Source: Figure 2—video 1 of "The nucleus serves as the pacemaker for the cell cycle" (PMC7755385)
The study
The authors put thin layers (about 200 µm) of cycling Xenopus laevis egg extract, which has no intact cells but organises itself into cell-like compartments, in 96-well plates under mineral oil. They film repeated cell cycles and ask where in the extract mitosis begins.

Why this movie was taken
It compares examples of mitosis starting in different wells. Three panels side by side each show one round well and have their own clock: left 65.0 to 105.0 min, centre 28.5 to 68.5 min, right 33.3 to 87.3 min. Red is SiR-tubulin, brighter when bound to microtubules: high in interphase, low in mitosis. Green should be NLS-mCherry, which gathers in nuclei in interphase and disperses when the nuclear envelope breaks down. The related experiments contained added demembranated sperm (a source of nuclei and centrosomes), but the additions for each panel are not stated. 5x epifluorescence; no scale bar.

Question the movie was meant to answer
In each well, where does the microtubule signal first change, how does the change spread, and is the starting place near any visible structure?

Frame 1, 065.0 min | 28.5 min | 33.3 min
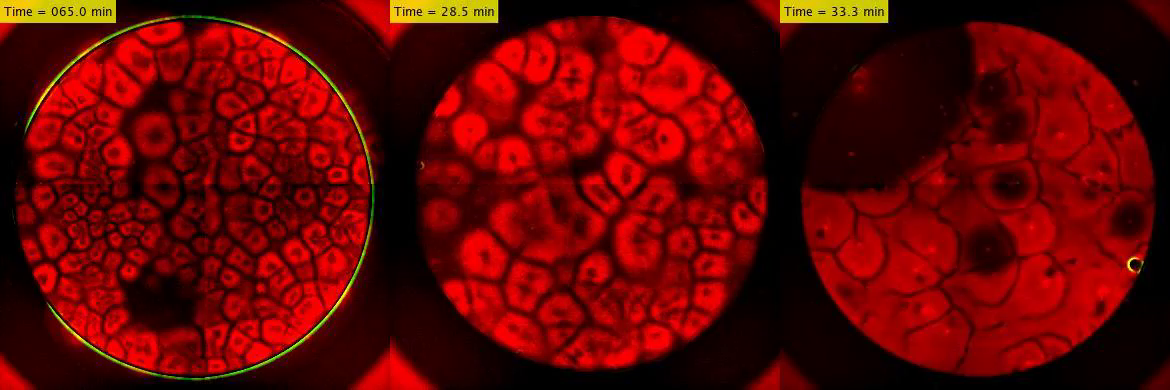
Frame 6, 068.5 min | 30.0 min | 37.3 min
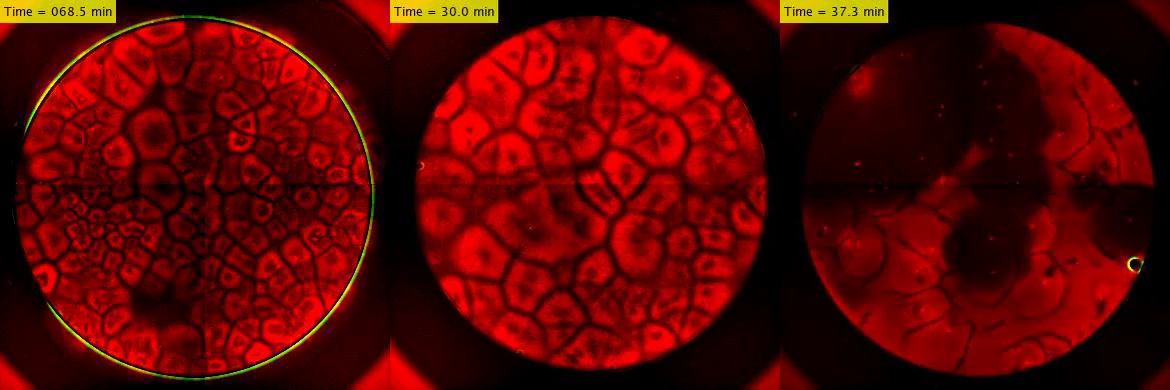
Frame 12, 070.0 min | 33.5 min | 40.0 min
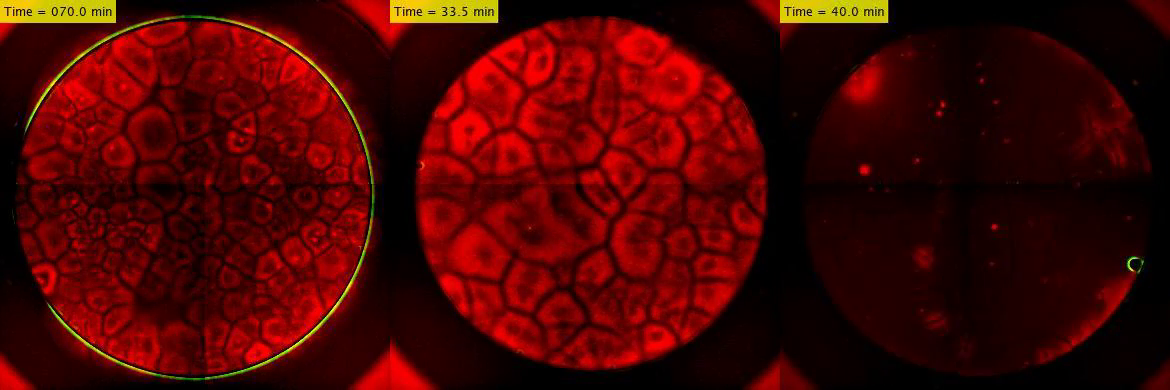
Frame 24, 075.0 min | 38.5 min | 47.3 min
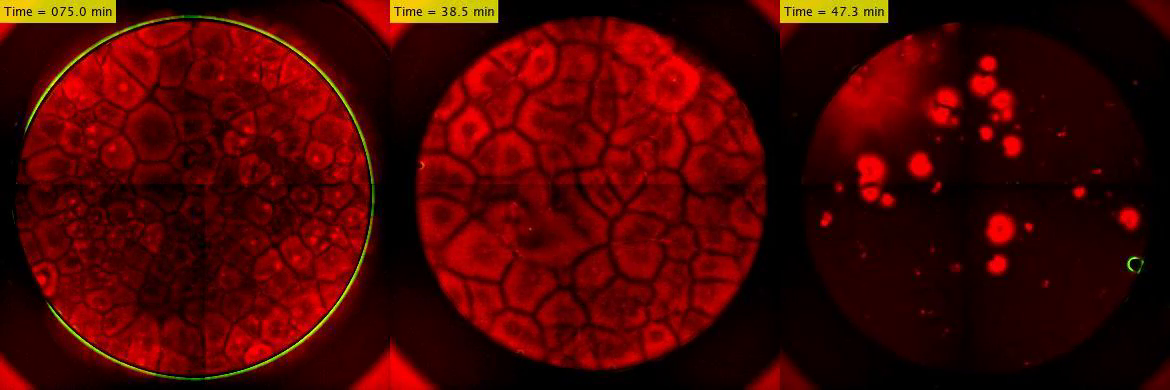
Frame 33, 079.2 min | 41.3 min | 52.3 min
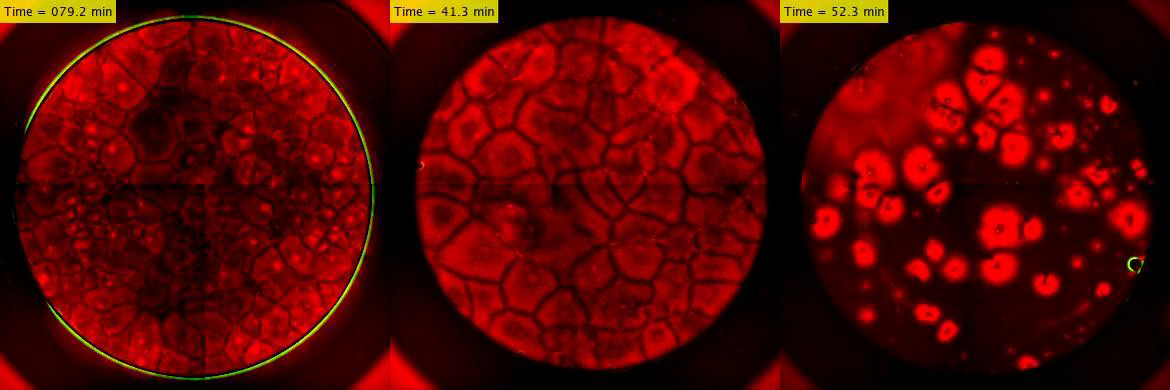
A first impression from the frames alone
The places where microtubules are lost first are also where asters arrive last, in two successive interphases. Seen: two microtubule-poor gaps are present at 65-66 min and fill by about 69-70 min. The first clear losses at 79-81 min occur at or beside these same places. After mitosis the same places are again among the last to refill (still dark at 95-98 min). Inference: nucleation-poor cytoplasm may gain its array late and lose it early, either because it reaches mitosis first or because a sparse array falls apart at lower Cdk1. The fast edge patch in the right well is also aster-poor. If general, apparent mitotic origins in a tubulin readout could partly mark regions short of organising centres. Both gaps lie near an image-tile join, where shading exaggerates darkness.

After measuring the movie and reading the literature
Late-filling gaps are not where mitosis starts
In one well of frog egg extract two patches that microtubules fill late do recur and lie next to places where mitosis begins, but the first losses start in neighbouring early-filled compartments, and in five other films only 5 of 130 late-filling patches were among the earliest tenth to lose their microtubules.

Two limits come first. There is no Cdk1 sensor, and the left well shows only one full mitosis and two gaps, so cause cannot be tested here. The nearest matching movie, without sperm, is neutral rather than opposed: 15 of its 30 late gaps lose before the well median.

The first reader saw two dark gaps in the left well, said they lose microtubules first and refill last, and suggested that aster-poor cytoplasm may pose as a mitotic origin.

The gaps are real, 2 of 2. They are microtubule-poor at 65 min and late again after mitosis, overlapping ten times more than expected by area. Tile-join shading does not explain them.

The claim that loss starts in them fails on closer timing, again in 2 of 2. At the top, a large filled compartment beside the gap starts at 77.2 min and the gap follows at 78.8-78.9. At the bottom, a filled near-edge compartment starts at 78.8 min; the gap centre follows at 80.3 and its far sides after 83. The lead is only about one image. A third late gap loses late. Poorly filled pixels do tend to lose earlier in this well (rho 0.30), but the gaps are no earlier than the same shapes rotated elsewhere (p about 0.15 and 0.6).

In five other movies the usual order is the reverse. Only 23 of 130 late gaps lose before the median and 5 of 130 in the earliest tenth. The latest-filling cytoplasm loses late on average in 32 of 34 cycles. The one strong exception is a region that passes through an extra cycle inside the window. The right well's central gaps mostly remain when the movie ends. Travelling waves from persistent sources would give this order (inference).

The best reading is that two weak sources sat beside two aster-poor gaps, and the clearing front crossed the gaps next. The gaps probably recur because organising centres stay in place; this was not tested. A local effect in this well, or an unlabelled nucleus in the top compartment, remains possible. A link to sparse, large compartments fitted this well (rho 0.43, p=0.02) but 0 of 20 other cycles.

The paper labels this panel 'others' and excludes depleted areas that do not expand. Its maps for the Figure 1 well also place late gaps in late-entering cytoplasm (by eye). A related study puts sources at nuclei or boundaries.

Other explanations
1) Aster-poor cytoplasm reaches mitosis first or loses a sparse array sooner (first reader). For: top gap rank 0.02-0.13, rho 0.30, no-sperm movie neutral (15 of 30 gaps). Against: sources are filled compartments in 2 of 2 cases, the third gap and the far sides of the bottom gap lose late, right-well central gaps mostly remain (16% v 72% cleared), and 107 of 130 other gaps do not lose before the median. About 4% as a general effect, about 15% as a contributor in this well.
2) Tile-join shading. For: pixels near the vertical join rank earlier, 0.39 v 0.52. Against: own-range scaling and join masking change nothing. About 5%; it exaggerates how dark the gaps look.
3) A hidden nucleus or centrosome in the top source compartment. For: round, dim centre, a single focus that persists through mitosis. Against: no green seen there, and the panel is labelled 'others'. Cannot be excluded, about 25%; compatible with the best explanation.
4) Sources favour regions of few, large compartments. For: aster density v loss time rho 0.43, rotation p=0.02 in the left well. Against: 0 of 20 cycles elsewhere at p<0.05, 2 of 20 significantly reversed. About 5%.

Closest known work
PMC7755385 (opened): same movie, and explicit exclusion of non-expanding microtubule-depleted areas; does not compare refill order with entry order. What is left as new is only that comparison, and it goes against the finding.
PMC7314552, Nuclei determine the spatial origin of mitotic waves (opened, passages): waves start at faster regions, nuclei or boundaries; the pacemaker nucleus is the most separated from its neighbours, a loose resemblance to a source beside a gap, but linked to nuclear import rather than sparse microtubules.
PMC12979205 (opened, passages): asters partition and invade extract; not about source location.
PMC12516129 and PMC11237086 (abstracts only): centrosome-independent asters; trigger-wave speed.

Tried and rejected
Own-range half-fill and half-loss maps with and without joins; loss thresholds 75, 50 and 25%; rotated and reflected masks; gap recurrence; locally detrended fill and loss (residual rho 0.12-0.71, positive in all 34 cycles); gap-by-gap counts; aster density. Positive control: the visible top gap scores rank 0.02.
Results against my reading: two no-sperm cycles have mean gap rank below 0.5 (0.46 and 0.07). The 0.07 case is a window artefact: the trace shows those pixels, at the border of the edge-source region, going through an extra cycle within the window. Raw fill-loss rho is -0.20 in the first no-sperm cycle. Locally late gaps rank just below 0.5 in some cycles (0.47, 0.49, 0.42, 0.47) and 0.08 in the artefact cycle.
Caveats: pixels that fail the amplitude cut are dropped, including much of the edge-source region in later no-sperm cycles. An apparent early clearing at the bottom of the right-well map is a baseline artefact of unfilled cytoplasm, so the central comparison uses only pixels within 110 px. The right well is followed only part-way through mitosis. The additions to the left well are not stated.

